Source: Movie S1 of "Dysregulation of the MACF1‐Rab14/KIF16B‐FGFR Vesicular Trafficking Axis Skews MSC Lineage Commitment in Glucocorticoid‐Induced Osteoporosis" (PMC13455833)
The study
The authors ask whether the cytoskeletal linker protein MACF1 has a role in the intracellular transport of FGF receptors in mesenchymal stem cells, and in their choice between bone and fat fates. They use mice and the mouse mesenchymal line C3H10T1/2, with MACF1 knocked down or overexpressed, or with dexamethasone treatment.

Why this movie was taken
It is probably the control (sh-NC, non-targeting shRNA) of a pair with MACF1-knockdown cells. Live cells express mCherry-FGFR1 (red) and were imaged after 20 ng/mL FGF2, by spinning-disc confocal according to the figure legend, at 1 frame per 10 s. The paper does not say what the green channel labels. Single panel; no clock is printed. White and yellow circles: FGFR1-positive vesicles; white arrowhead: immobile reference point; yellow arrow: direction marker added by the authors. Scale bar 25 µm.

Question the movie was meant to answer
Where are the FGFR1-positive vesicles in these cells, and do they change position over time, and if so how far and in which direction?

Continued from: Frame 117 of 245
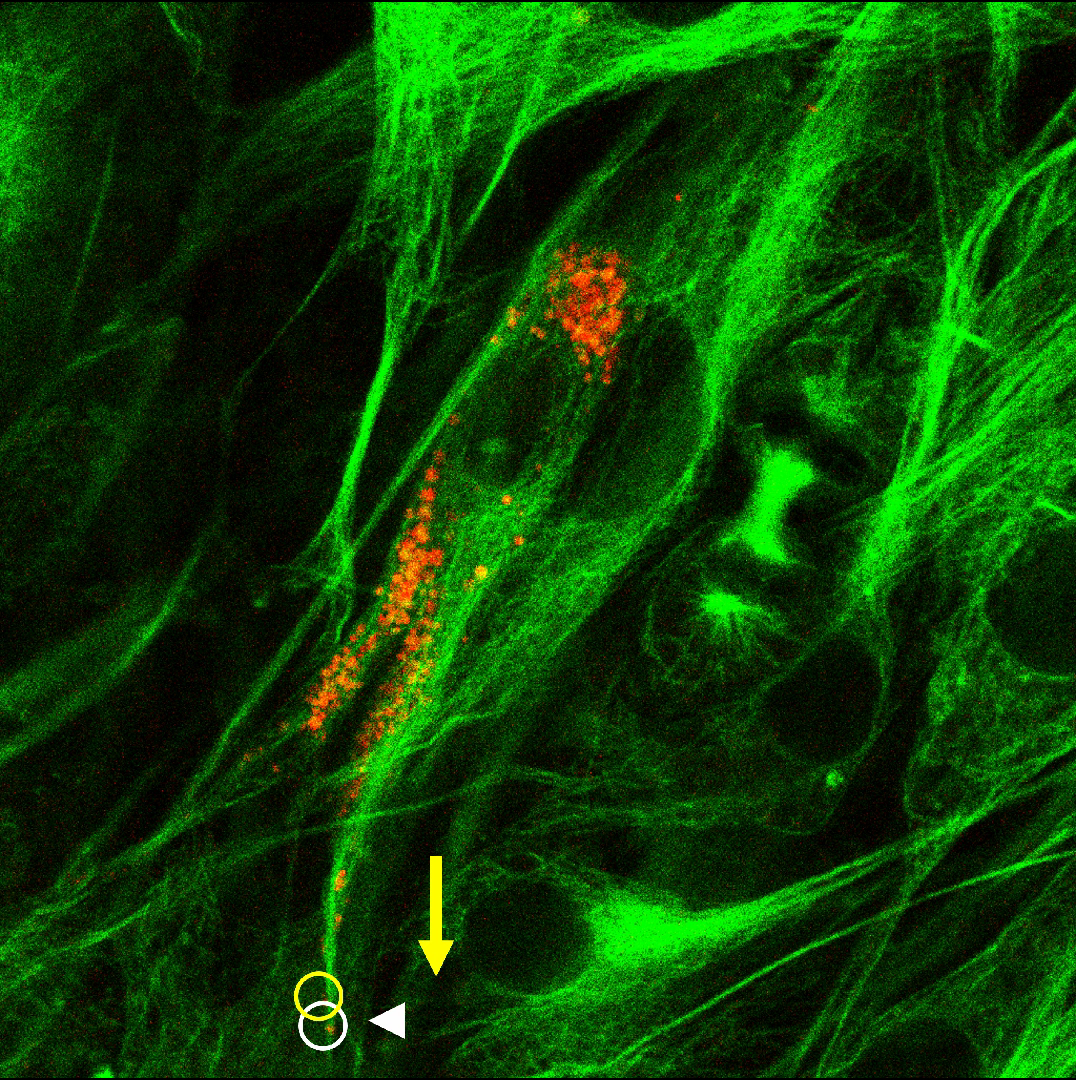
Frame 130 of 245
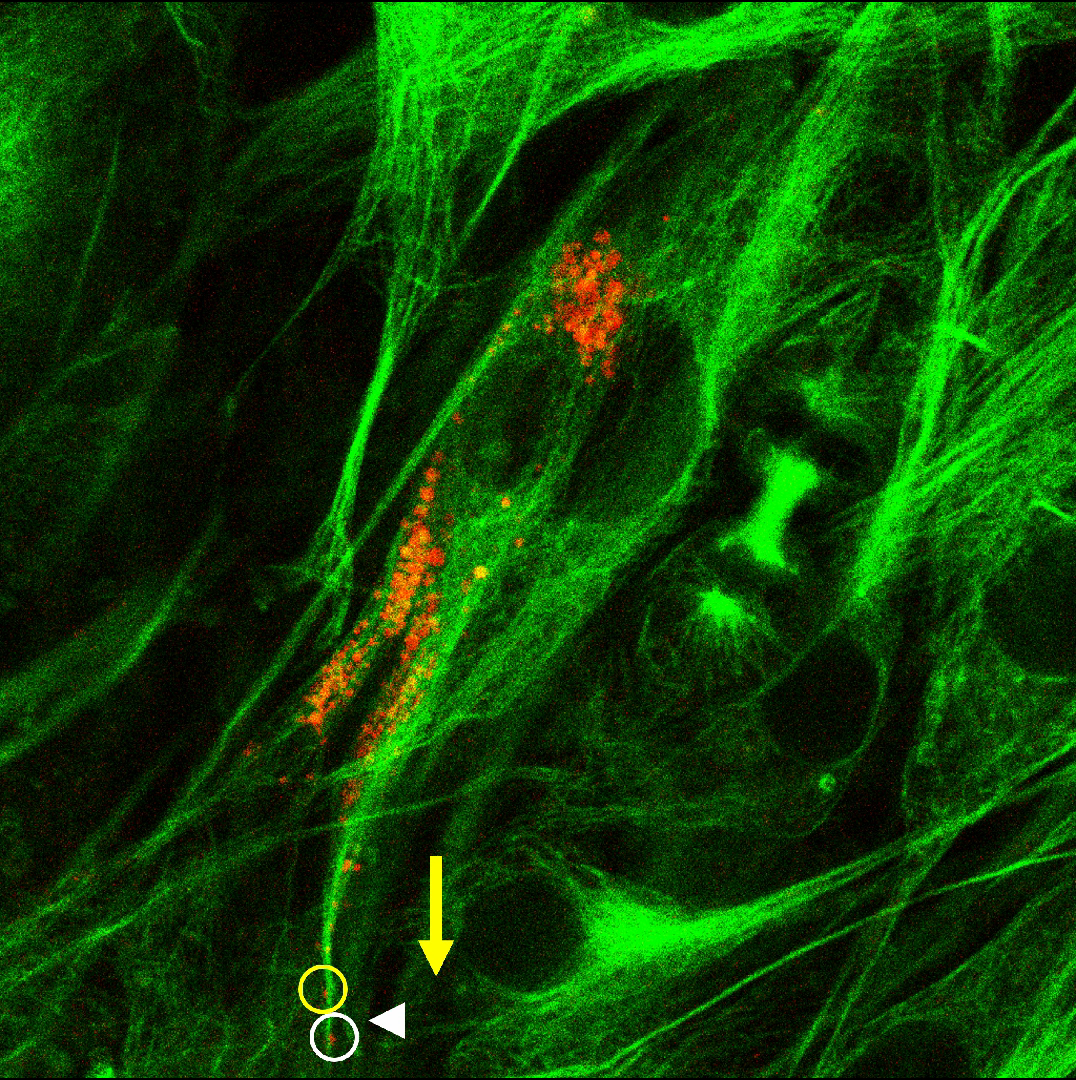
The cell moves the white-circled FGFR1 vesicle about 1 µm farther outward, along the authors' arrow, while the yellow-circled vesicle stays in place. The yellow spot has become bright again within about 0.2 µm of its faint position before, so the circle's backward shift is only a re-centring, and that vesicle has made no outward run. A moving vesicle beside a stationary one means that movement of the process alone does not explain the separation; an independent motor-driven step probably does, though it is short.

The lone vesicle beyond the perinuclear pack lies another 2 µm or so inward, on the same heading. This persistence strengthens the case for directed, dynein-type transport. Farther up the main process, the two parts of the small group lie about 1 µm nearer the cell body, perhaps also an inward shift. The filament view has meanwhile changed toward the odd one seen at frame 78, so either the optical plane or the time order may again be involved.

The dense FGFR1 stores stay in place, and the neighbour's spindle shows no clear progression.

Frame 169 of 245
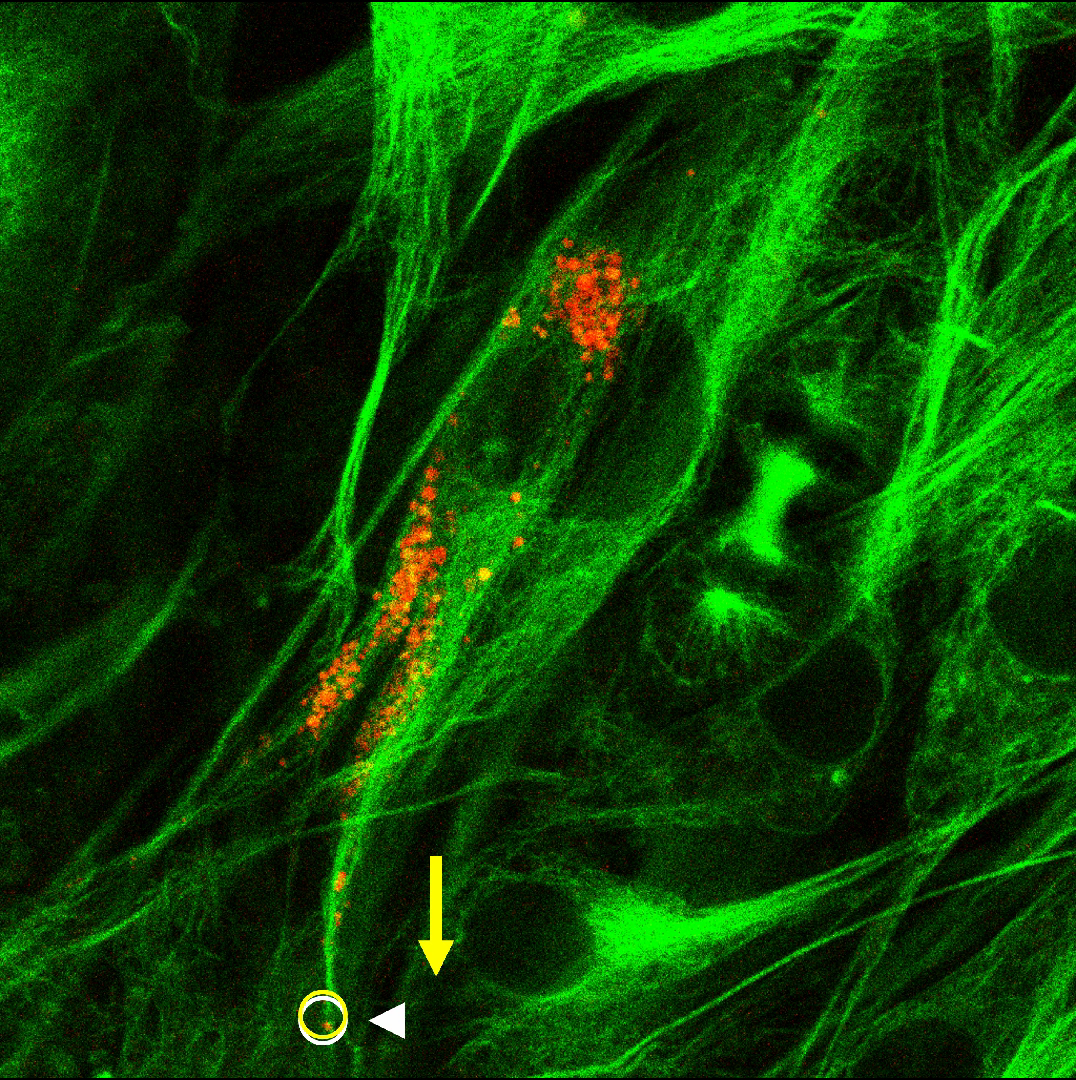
The cell keeps its lone FGFR1 vesicle almost still beyond the perinuclear pack for most of this interval, and then the vesicle appears about 4.4 µm farther away, within about 0.2 µm of where it sat at frame 104. The rest of the scene goes back with it: the filaments match frame 104 more closely than the image just before, and the neighbour's asters are about 0.2 µm closer together. A return this complete is better explained by an image out of time order, or by a focus return, than by a kinesin-driven outward run, so the inward journey has not clearly been reversed.

In the main process, the white-circled vesicle is nearly still at first. At frame 157 the white circle is empty and only a weak spot lies beyond it, about 1.6 µm outward; at the end one bright spot lies again near the frame 104 position. The yellow-circled vesicle keeps its site through frame 157, but its circle then jumps about 2.5–3 µm outward onto the bright spot that the white circle also encloses. This is probably a change in which vesicle is marked: the old site is hidden under the circle's rim, and neither a meeting nor fusion is shown.

The dense FGFR1 stores remain anchored or confined, and the neighbour's spindle shows no clear progression.

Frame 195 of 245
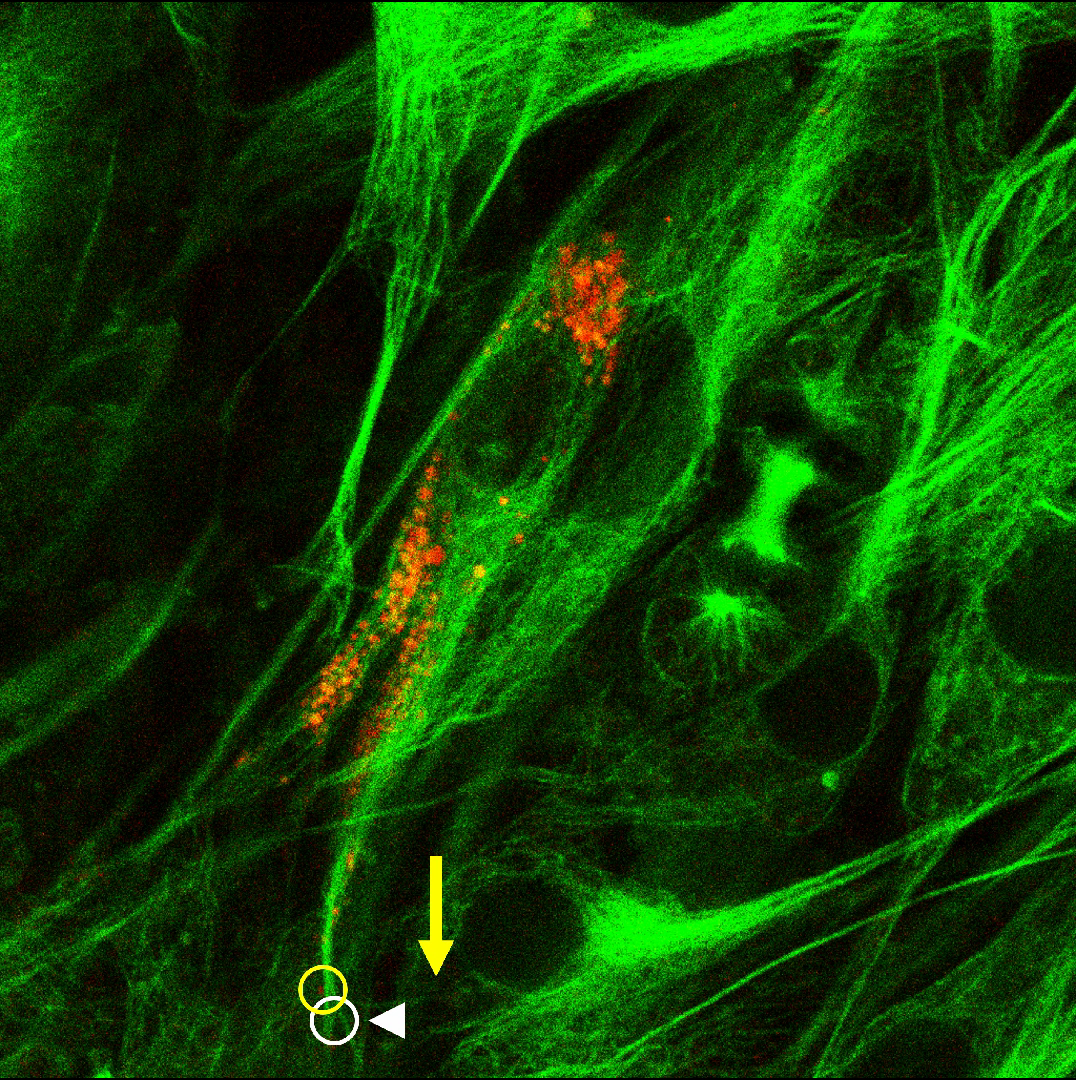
The cell's lone FGFR1 vesicle is again close to the perinuclear pack. It lies about 5.3 µm nearer in the first image step and then barely moves, while the pack and nucleus hold position. It has come back to the place it held just before the last excursion, and the filament view has come back too, so the excursion coincides with a single odd image. A fresh dynein-driven run is possible, but this cannot be counted as a second journey until the order of the images is known.

In the main process, the two circles separate again in the second step. The yellow one returns to the site its vesicle held earlier, with a faint FGFR1 spot within about 0.3 µm of the old position, so this vesicle probably stayed there while its circle was placed elsewhere. That argues against fusion with the white-circled vesicle. The white circle moves about 1 µm sideways but contains no clear spot, so the shift is not evidence of transport. Farther up, the small group has dimmed, with one spot slightly nearer the cell body.

The dense stores remain confined, and the neighbour's spindle shows no clear progression.

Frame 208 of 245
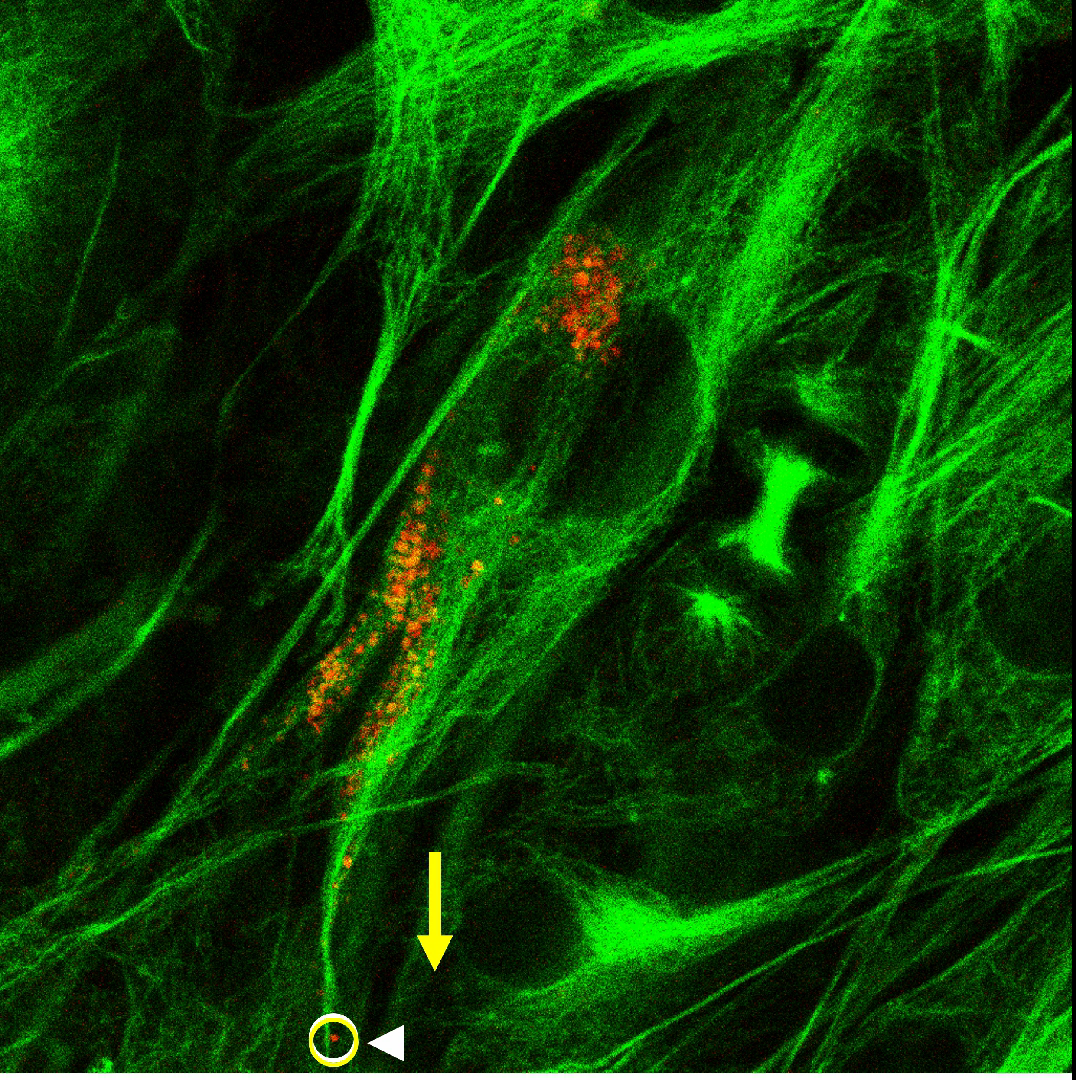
The cell again has a bright FGFR1-positive vesicle far out in its main process, just beyond the bright end of the filament bundle, and both circles now sit on it. Relative to the largely stationary cell body, the yellow circle has moved about 5 µm outward, along the authors' arrow, but the yellow-circled vesicle has probably not: a faint spot persists within about 0.7 µm of its old site. The bright one lies where the white-circled vesicle was in frame 78, so it is more likely that vesicle, visible again, than a new kinesin-type run. The two tracks have probably been assigned to one vesicle.

The lone vesicle beyond the perinuclear pack has disappeared. It may have joined the pack, but loose vesicles along the pack's edges have also faded as the filament view over the nucleus changed, so focus is at least as likely. The whole view closely matches frame 78, when this vesicle was also missing, and differs much more from the image just before.

The main FGFR1 stores stay confined. The neighbour's asters are about 0.4 µm farther apart and its midzone is narrower, again as in frame 78. This could be a later stage of elongation, but the jump in view leaves that uncertain.

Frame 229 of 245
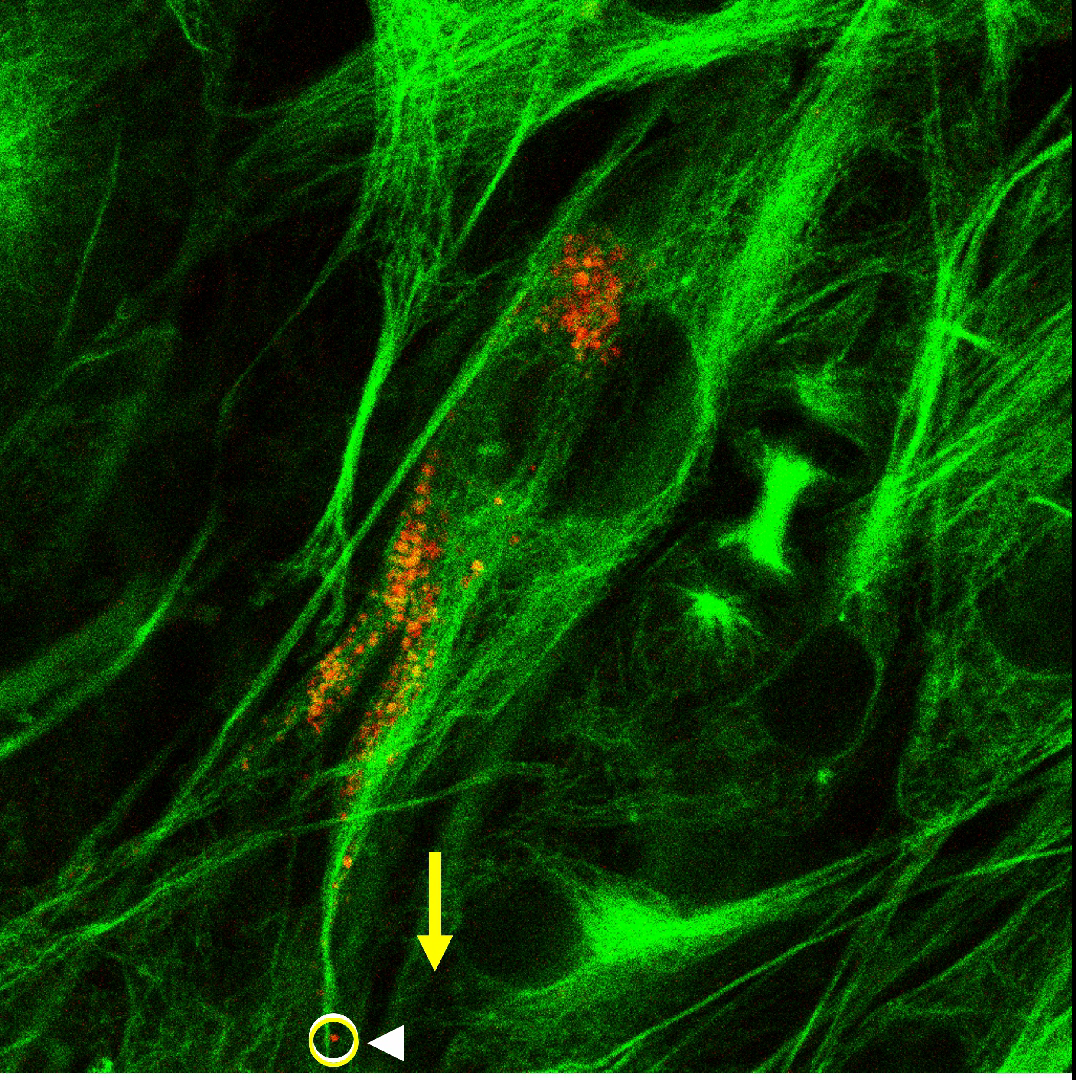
The cell shows no FGFR1 transport over this interval, because no new image is shown. The distal vesicle, the loose vesicles beside the nucleus, the dense stores and the neighbour's spindle all keep their positions, down to the fine grain of the signal. The final image is held, as at the start, so this stillness is not evidence that the cargo has paused, docked or been anchored.

The last recorded state leaves both circles on one FGFR1 spot far out in the process, although they began about 6–7 µm apart. This does not show that the yellow-circled vesicle travelled that distance: a faint spot still lies near the site it occupied through most of the movie, about 1.6 µm nearer the tip than at the opening, and the bright spot fits the white-circled vesicle. Across the movie, the better-supported picture is a mostly retained FGFR1 pool with a few vesicles displaced by several micrometres, whose direction depends on the order of the images. Whether MACF1 supports those movements needs the knockdown comparison.

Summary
These mesenchymal stem-like cells sense FGF2 through FGFR1. In other cells, endocytosed and newly made receptor moves along microtubules by kinesin and dynein, and MACF1 links those tracks to actin. Here one cell keeps most of its visible mCherry-FGFR1 in two vesicle stores at opposite ends of the nucleus, which hold their shape from frame 1 to 229. A few outlying vesicles shift by several micrometres.

The movie holds only 15 different images, about 140 s at the stated 10 s interval, and they are probably not shown in time order. The filaments across the field, the FGFR1 pattern and the neighbour's spindle all place them in the same smooth series: 52, 39, 65, 1, 91, 104, 169, 117, 182, 143, 156, 195, 130, 78, 208. In that series, the neighbour's asters separate from about 19.6 to 21.5 µm, and the lone vesicle beyond the perinuclear pack rests, makes one inward move of about 5 µm and rests again. As shown, the spindle would shorten and the vesicle would reverse. A focal sweep could mimic part of this, but a late-anaphase spindle sets the likely direction of time. The apparent shuttling of the lone vesicle is therefore probably not real.

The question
The movie answers this partly. Location is clear: FGFR1 vesicles lie mainly in the pack at one end of the nucleus and in filament-aligned files at the other, with sparse vesicles in the processes (frames 1–229). Some differ in position by about 1–5 µm between images.

Direction is less certain. The best-supported run is the lone vesicle's, inward (frames 169, 117 and 182 in the inferred order). The white-circled vesicle ranges over about 3 µm along the process in either order and ends within about 1 µm of its start. The yellow circle ends 6 µm farther along the arrow (frames 1 and 229), but on the bright spot the white circle also marks; a faint spot persists near the yellow-circled vesicle's own site, only about 1.6 µm outward. Long outward transport of that vesicle is thus not supported. MACF1's role cannot be judged without the knockdown.

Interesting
1. The lone vesicle's inward move may be a single dynein-type run between two resting sites. Across frames 169, 117 and 182 it would cover about 5 µm in roughly 20 s, or 0.27 µm per second, if neighbours in the inferred order are 10 s apart. Confidence is moderate, because order and interval are inferred. The raw stack with timestamps, then dynein inhibition, would test this.

2. A few vesicles near the nucleus carry both signals and move little, such as the one beside the filament mesh in frames 1–229. They could be lysosomes that accumulate the second label, or autofluorescent bodies, so not all stored FGFR1 need be in signalling endosomes. Confidence is low. Single-label controls and Rab5, Rab11, LAMP1 and Golgi markers would separate these.

3. The neighbour's spindle probably is elongating. In the inferred order its asters part by about 1.9 µm, or 0.8 µm per minute, slower than the 2.4 µm per minute of early anaphase in human RPE-1 cells (PMC8098747), as a late spindle might be. No furrow is evident, which needs no stall if the recording lasts about 2 minutes. Confidence is moderate; focus contributes an unknown share. Timestamps and a chromosome marker would decide.

